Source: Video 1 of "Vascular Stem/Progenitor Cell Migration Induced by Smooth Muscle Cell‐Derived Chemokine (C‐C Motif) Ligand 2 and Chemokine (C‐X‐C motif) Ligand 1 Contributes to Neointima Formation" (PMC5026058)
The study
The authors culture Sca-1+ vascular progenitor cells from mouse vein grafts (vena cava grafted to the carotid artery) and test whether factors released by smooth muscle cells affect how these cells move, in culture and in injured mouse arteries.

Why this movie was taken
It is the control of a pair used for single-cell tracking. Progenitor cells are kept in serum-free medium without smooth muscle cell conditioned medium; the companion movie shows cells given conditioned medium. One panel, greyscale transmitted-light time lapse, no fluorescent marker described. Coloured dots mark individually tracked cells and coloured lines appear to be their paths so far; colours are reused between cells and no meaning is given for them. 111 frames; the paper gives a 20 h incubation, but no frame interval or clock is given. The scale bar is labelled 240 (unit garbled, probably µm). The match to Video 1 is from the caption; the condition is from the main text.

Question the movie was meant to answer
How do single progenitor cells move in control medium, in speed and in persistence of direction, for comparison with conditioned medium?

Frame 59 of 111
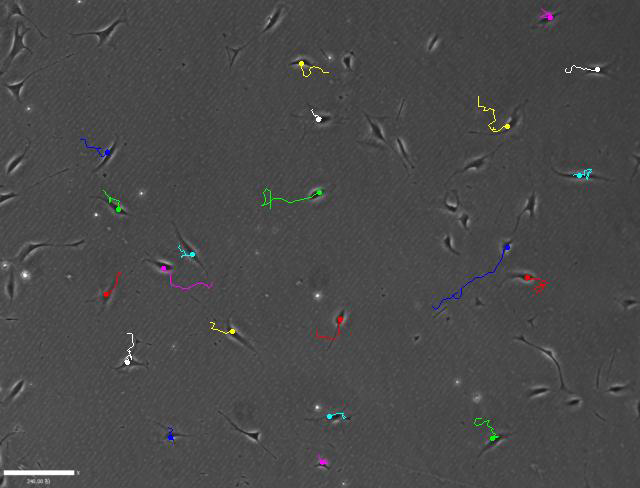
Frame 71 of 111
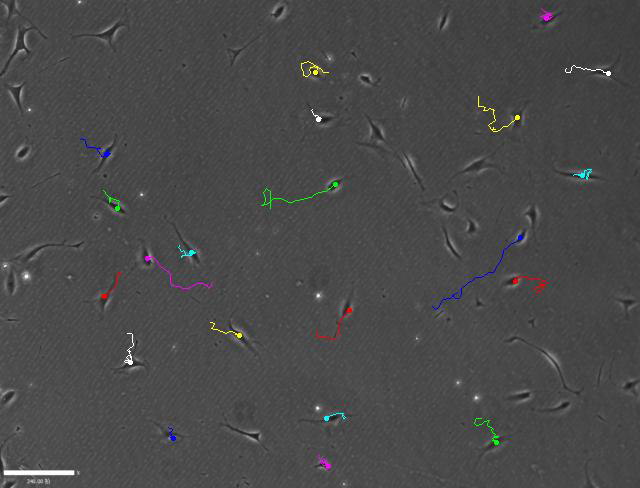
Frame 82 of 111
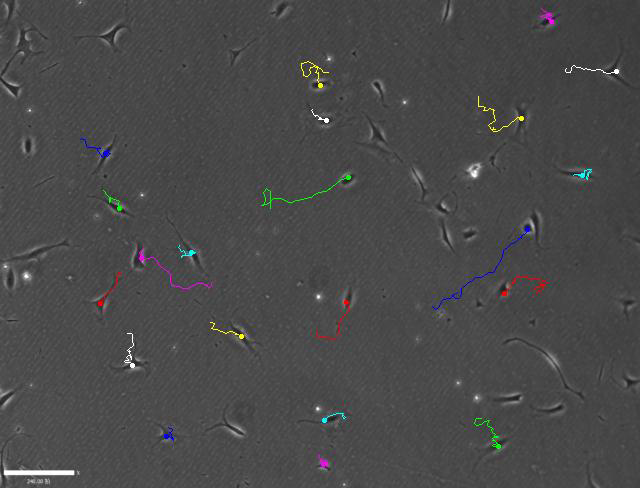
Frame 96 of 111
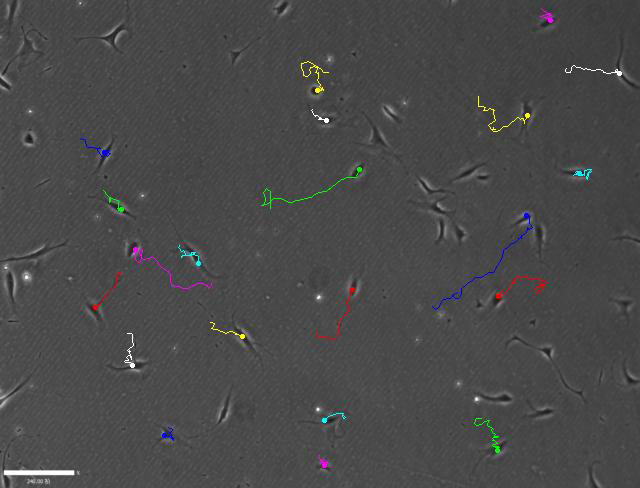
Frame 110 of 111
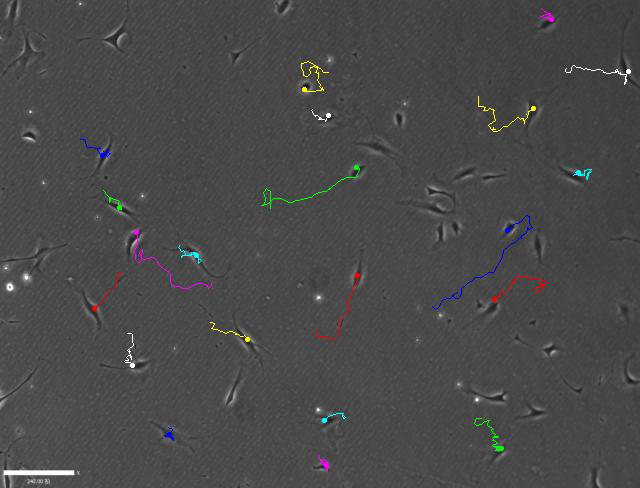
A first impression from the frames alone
A mitotic cell keeps one arm anchored, and the arm end enlarges before the daughters have re-spread. Seen: the arched cell rounds up (frames 73-76) but leaves a branched arm end on the dish, joined by a thin tether. This piece is faint at frame 79, then looks darker and branched at frame 82, while the main body is still bright and lobed. By frame 85 it is a clear star-shaped extension, and one daughter forms a spindle along it; the other stays compact. Known: some elongated cells round incompletely and keep adhesions through mitosis. Inference: cytoplasm may flow back along the tether, or the arm end may spread locally, during cytokinesis. The daughter that inherits the arm would then gain adhesion and polarity first. The enlargement before re-spreading is the extra point beyond the notes.

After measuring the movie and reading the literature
Dividing cell's left-behind arm revives before daughters spread
When one vascular progenitor cell rounded up to divide, it left a forked piece of itself stuck to the dish, and that piece darkened and pushed its prongs back along their old tracks a few frames before the daughter cells spread; a second cell showed a fainter version and a third did not.

What could not be tested comes first. There is no DNA, adhesion or membrane marker, and the tether was not cut, so cause and exact mitotic stage stay open. The strongest event is one cell.

An elongated, untracked progenitor with a forked right-hand end rounds up to divide. Its body is a bright disc at frames 76-80, but the fork stays on the dish as a small knob on a thin tether. The first reader saw this correctly.

The extra point, enlargement before the daughters re-spread, holds with a correction. The arm end's dark area rises from 5 to 54 pixels over frames 78-83; none of 2034 comparable random patches rose as much by 82. Yet bright and dark pixels together do not increase: much of the change is a raised knob turning flat and dark. What lengthens are the prongs. The lower one advances into former background along the track it held before division; the upper one also returns, though partly over a faint fibre that never vanished. Focus is steady.

The arm darkens at 80-82, while the middle of the tether is indistinguishable from background; the tether thickens at 83, as two daughters appear. This favours local flattening first and reconnection second, though a sub-pixel tether could carry flow.

I then counted. Across ten completed divisions in the two movies, three leave a detached piece. It darkens before the daughters separate in two of these three, and prongs visibly extend in one. In the second cell the change is small and starts as the body elongates, which suggests anaphase. The third, in Video 2, does not regrow early. So the timing fits ordinary mitotic exit at least as well as an earlier local release.

One target daughter joins the arm and forms a spindle; the other stays small: 3.9-fold different at frame 89, 1.9-fold at 111, with the fork withdrawn by about frame 91. The larger sister is on the remnant side in both early-darkening cells, but the third remnant cell has arms on both sides, and the other divisions were too poorly segmented for a comparison. Early polarity from inheriting an arm is therefore not established.

The source paper uses these movies only for speed and persistence. The nearest paper opened shows daughters respreading along retraction fibres into the mother's footprint, and unequally when attachments are lost; another shows protrusions kept through mitosis. What is left as new is narrow: a tethered end reviving before a daughter reaches it, clear in one cell at roughly 11-minute sampling.

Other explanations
(1) Cytoplasm pushed along the tether from the dividing body (the first reader's other option): about 17%. For: body shape changes at 81-83, tether thick at 83. Against: arm darkens at 80-82 with no detectable tether signal. May contribute at 82-83.
(2) Optical: the raised knob settles into focus without growth: about 15%. For: bright-to-dark flip, constant total area, NE line partly pre-existing. Against: SE prong advances into former background; steady field and neighbour focus.
(3) Separate small cell or debris: about 2%. Against: continuous with the mother at 73-74 and a daughter from 83.
(4) Halo masking by the bright body: about 1%. Against: body equally round and saturated at 76-80 while the arm changes.
ASYMMETRY CLAIM (arm inheritor gains adhesion and polarity first): not established. The larger sister is on the remnant side in 2 of 2 cells with early darkening (97 vs 25 px; 48 vs 21 px), but in the third remnant cell (Video 2) sisters are 85 vs 125 px with arms on both sides. Segmentation failed or fluctuated in several of the other seven, some ratios reaching 2 or more, so there is no clean comparison group. Tilted or unequal cytokinesis explains it equally well.

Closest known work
Nearest: PMC7614879 (opened). Retraction fibres are a memory of mother shape, daughters respread along them into the mother's footprint, and severed or lost attachments make sisters respread unequally. Same: footprint re-used, unequal respreading. Left as new: the distal piece flattening and extending before the daughters reach it; not seen in the passages read.
PMC7619237 (opened): protrusive endothelial and mesenchymal-like cells keep interphase shape through mitosis, some elongate in it, giving unequal daughters. Differs: here the body rounds fully and only a tethered end remains.
PMC10104879 (opened): mitotic cells bind ECM but cannot spread; fibre anchors are remodelled focal adhesions. A contrast only if the arm spreads before anaphase, which is untested.
PMC7423972 (opened): review; retraction fibres hold the round cell, poles relax from anaphase. Fits the timing.
PMC6122981 (CDK1 and adhesion), PMC7617726 and PMC11473597 (migrasomes): search openings only, not opened. Migrasomes are released; this piece is rejoined.

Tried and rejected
Total perturbed area as a growth measure: no growth, so 'enlarges' was narrowed to darkening plus prong extension. An annulus measure over all ten divisions to count remnants automatically: mixes in neighbours, body edges and spreading daughters, so the 3 of 10 count rests on the gallery by eye. Two-seed sister segmentation over ten divisions: several mis-splits; component areas used for four cells only. Bright-blob mitosis detector also returned overlays, debris and an unfinished rounding at (9,286), excluded by eye. Dark processes beside (594,392): already separate before rounding, probably neighbours'. Thin fibres at other divisions, such as (324,22), (370,85) and the long arm at (130,18), were not counted as detached pieces; (370,85) has a fine line that becomes clearer at 17-19 and is ambiguous. Searches for spreading detached remnants and for processes kept through mitosis found no closer paper; titles and abstracts only.

